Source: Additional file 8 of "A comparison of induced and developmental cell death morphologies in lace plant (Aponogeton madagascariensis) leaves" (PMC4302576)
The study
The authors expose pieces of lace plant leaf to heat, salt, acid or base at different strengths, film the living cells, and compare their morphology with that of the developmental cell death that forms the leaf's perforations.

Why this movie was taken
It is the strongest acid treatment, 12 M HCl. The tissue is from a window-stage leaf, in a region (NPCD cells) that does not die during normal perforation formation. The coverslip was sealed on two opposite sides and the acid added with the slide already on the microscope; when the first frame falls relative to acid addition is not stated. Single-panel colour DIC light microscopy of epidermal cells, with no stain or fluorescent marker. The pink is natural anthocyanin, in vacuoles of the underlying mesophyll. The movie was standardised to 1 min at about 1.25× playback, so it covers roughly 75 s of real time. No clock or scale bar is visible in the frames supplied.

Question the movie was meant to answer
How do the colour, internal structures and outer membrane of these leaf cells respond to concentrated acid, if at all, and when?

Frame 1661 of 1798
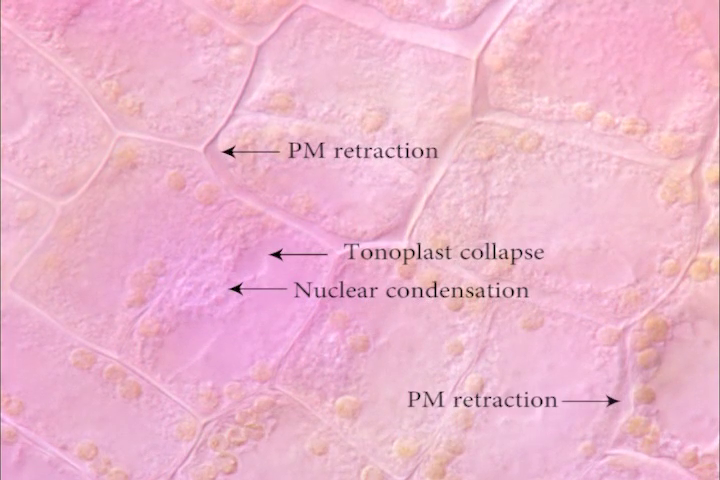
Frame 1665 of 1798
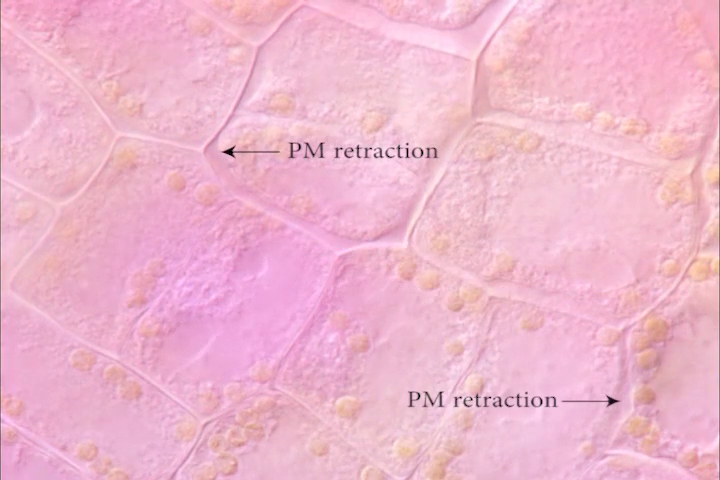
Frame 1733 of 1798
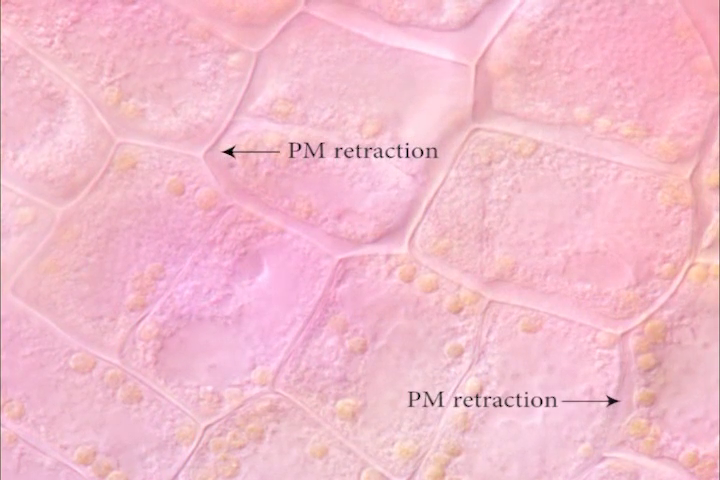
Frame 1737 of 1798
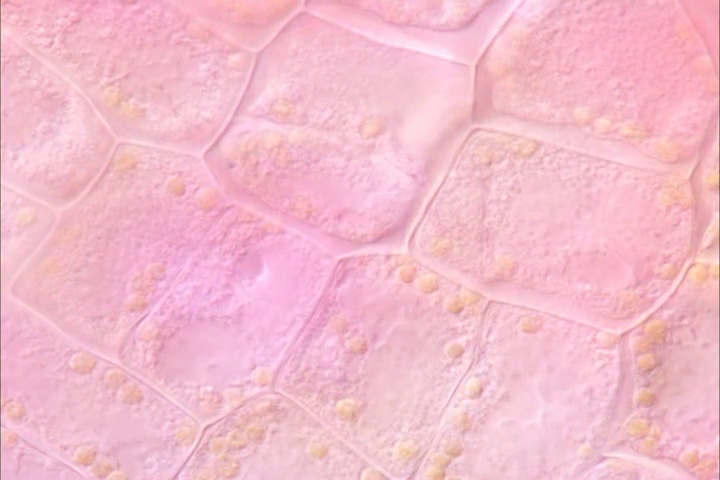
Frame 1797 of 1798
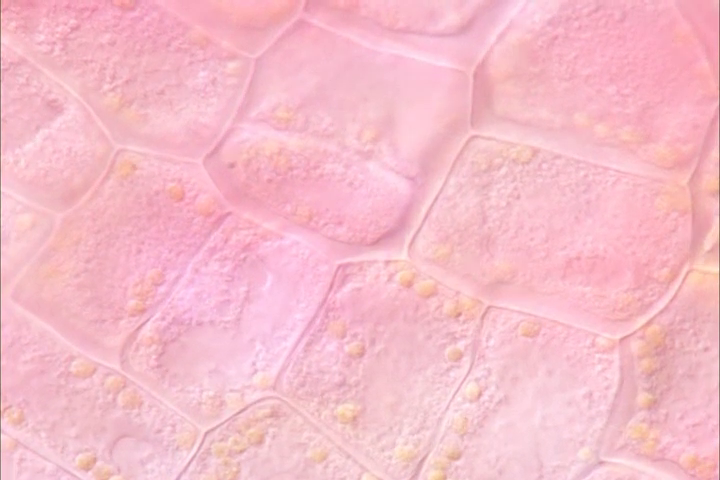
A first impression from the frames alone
Red pigment follows the outlines of epidermal protoplasts late in acid injury. In the frames, the retracted protoplast of the clustered-plastid cell becomes deeper pink than the smooth band between it and the wall, and the colour edge follows the protoplast edge. Strong colour steps at the walls of the wedge-pocket cell and the cell above it look similar. The background places anthocyanin in the mesophyll, whose colour boundaries need not match epidermal protoplasts. Inference: anthocyanin released below may enter and bind the coagulated epidermal protoplasts, or these epidermal cells may hold pigment that was masked at their original pH. A mesophyll cell that happens to lie directly beneath, or refraction at the gap, could also do this.

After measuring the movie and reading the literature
Red colour edge is mostly optics, not pigment
In acid-killed lace plant leaf cells the pink seems to stop at the edge of shrunken cell bodies, but in only 3 of 10 gaps measured in one movie was the cell body redder than the gap beside it, so the edge is mostly microscope shading over pigment that probably lies in the cells below.

The depth of the pigment cannot be tested here, because the movie has no z-stack; what can be tested is whether the late red follows the outlines of the epidermal protoplasts. In this one movie it mostly does not.

Reddening is real. Between frames 1699 and 1795 ln(R/G) rises by 0.03-0.04 in the clustered-plastid and top-right cells. Yet the clustered cell had a higher ratio earlier, and its green level hardly changes late, so this is mainly a violet-to-red shift.

I measured ten gaps in seven cells against the adjacent protoplast. The protoplast was redder in 3 of 10, the gap was redder in 4, and 3 did not differ. The top-right cell gave opposite signs on two sides. In the clustered cell, the main example, one gap was redder than the protoplast and two did not differ.

The two strongest edges that fit the reader, at the lower sides of the top-right and wedge-pocket cells, are on the bright DIC side; the wedge gap is 78% clipped in red. The blue/green ratio, whose channels are not clipped, detects known red differences in this movie yet shows no step there. When the wedge gap opens, the colour dip stays about 5 px from the wall while the texture edge moves inward (one gap tested). Overall, R/G follows DIC brightness (-0.66) far more than B/G does (-0.21).

Some measurements go the other way. Two of the clustered cell's three gaps redden less late than the protoplast (differences 0.017 and 0.021) and have lower B/G; clipping does not explain this. One further cell is redder in both measures. A 0.03-0.05 edge survives brightness correction at bright-side gaps. Denser protoplast or a mesophyll cell beneath could account for these, but that is untested.

The broad pattern fits pigment below: the main violet domain is a soft disc crossing three epidermal cells in frame 1 and keeps its place. That it is mesophyll is inferred, in agreement with the paper.

The source paper already reports bright pink cells in 12 M HCl, retained anthocyanin and a likely low-pH cause. Fig. 4B, another field, looks evenly salmon-pink. No other movie uses strong acid, and none of the five opened shows red protoplasts after death. Four searches found no report of acid-killed protoplasts stained by released anthocyanin, which means little since the effect itself is mostly unsupported.

Conclusion: known acid reddening, outlined mainly by DIC shading and clipping. Pigment uptake remains possible only as an unproved exception in one or two cells.

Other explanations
1. Released mesophyll pigment binds coagulated epidermal protoplasts: about 7%. For: two clustered-cell gaps with smaller late reddening and lower B/G; lower-left cell. Against: 4 of 10 gaps redder than protoplast; colour dip does not move with the edge (1 of 1 tested); wedge red is a patch, not the whole protoplast.
2. Epidermal cells hold their own weakly coloured pigment that acid reveals: about 7%. For: top-right cell rather pale early, red late. Against: colour domain crosses cells at frame 1; a mesophyll cell below would look the same.
3. Denser, scattering protoplast makes an existing tint look deeper, without transfer: about 6% as main cause. Could explain the clustered-cell exceptions; untested.
4. Shrinkage concentrates pigment: not separable from 1 or 2; nearly unchanged green (172 to 173) gives no sign of it.

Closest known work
Nearest: PMC4302576 (opened, passages and figures): same acid reddening, retained anthocyanin and PM retraction. Left over: only where the red lies relative to retracted epidermal protoplasts, which this movie does not support as a finding.
PMC3466136 (opened, passages): lace plant developmental death; vacuolar anthocyanin lost early; mesophyll plasma membranes collapse before epidermal. No acid, no pigment uptake reported there.
PMC6222895 (opened, passages): anthocyanin forms change with pH; affinity for proteins. Makes reddening and binding plausible; no cells.
PMC6963288 (search result only): vacuolar anthocyanin in onion epidermis; no acid death.
No paper on anthocyanin staining of acid-coagulated epidermal protoplasts appeared in four searches.

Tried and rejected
Raw R/G as sole pigment measure: red clips and the ratio follows DIC brightness. Green alone: too shading-sensitive (-0.87). Comparing clustered-cell gaps with one distant protoplast ROI made two gaps look paler; against the adjacent protoplast they do not differ in R/G, so that earlier comparison was replaced. The 2 M NaCl B/G step shows the method sees a real edge, but of chlorophyll, so red sensitivity was tested separately. Change maps: no clean protoplast outline, but contaminated by moving DIC edges and text labels. Vertical drift of 9 px from 1399 to 1798 corrected.

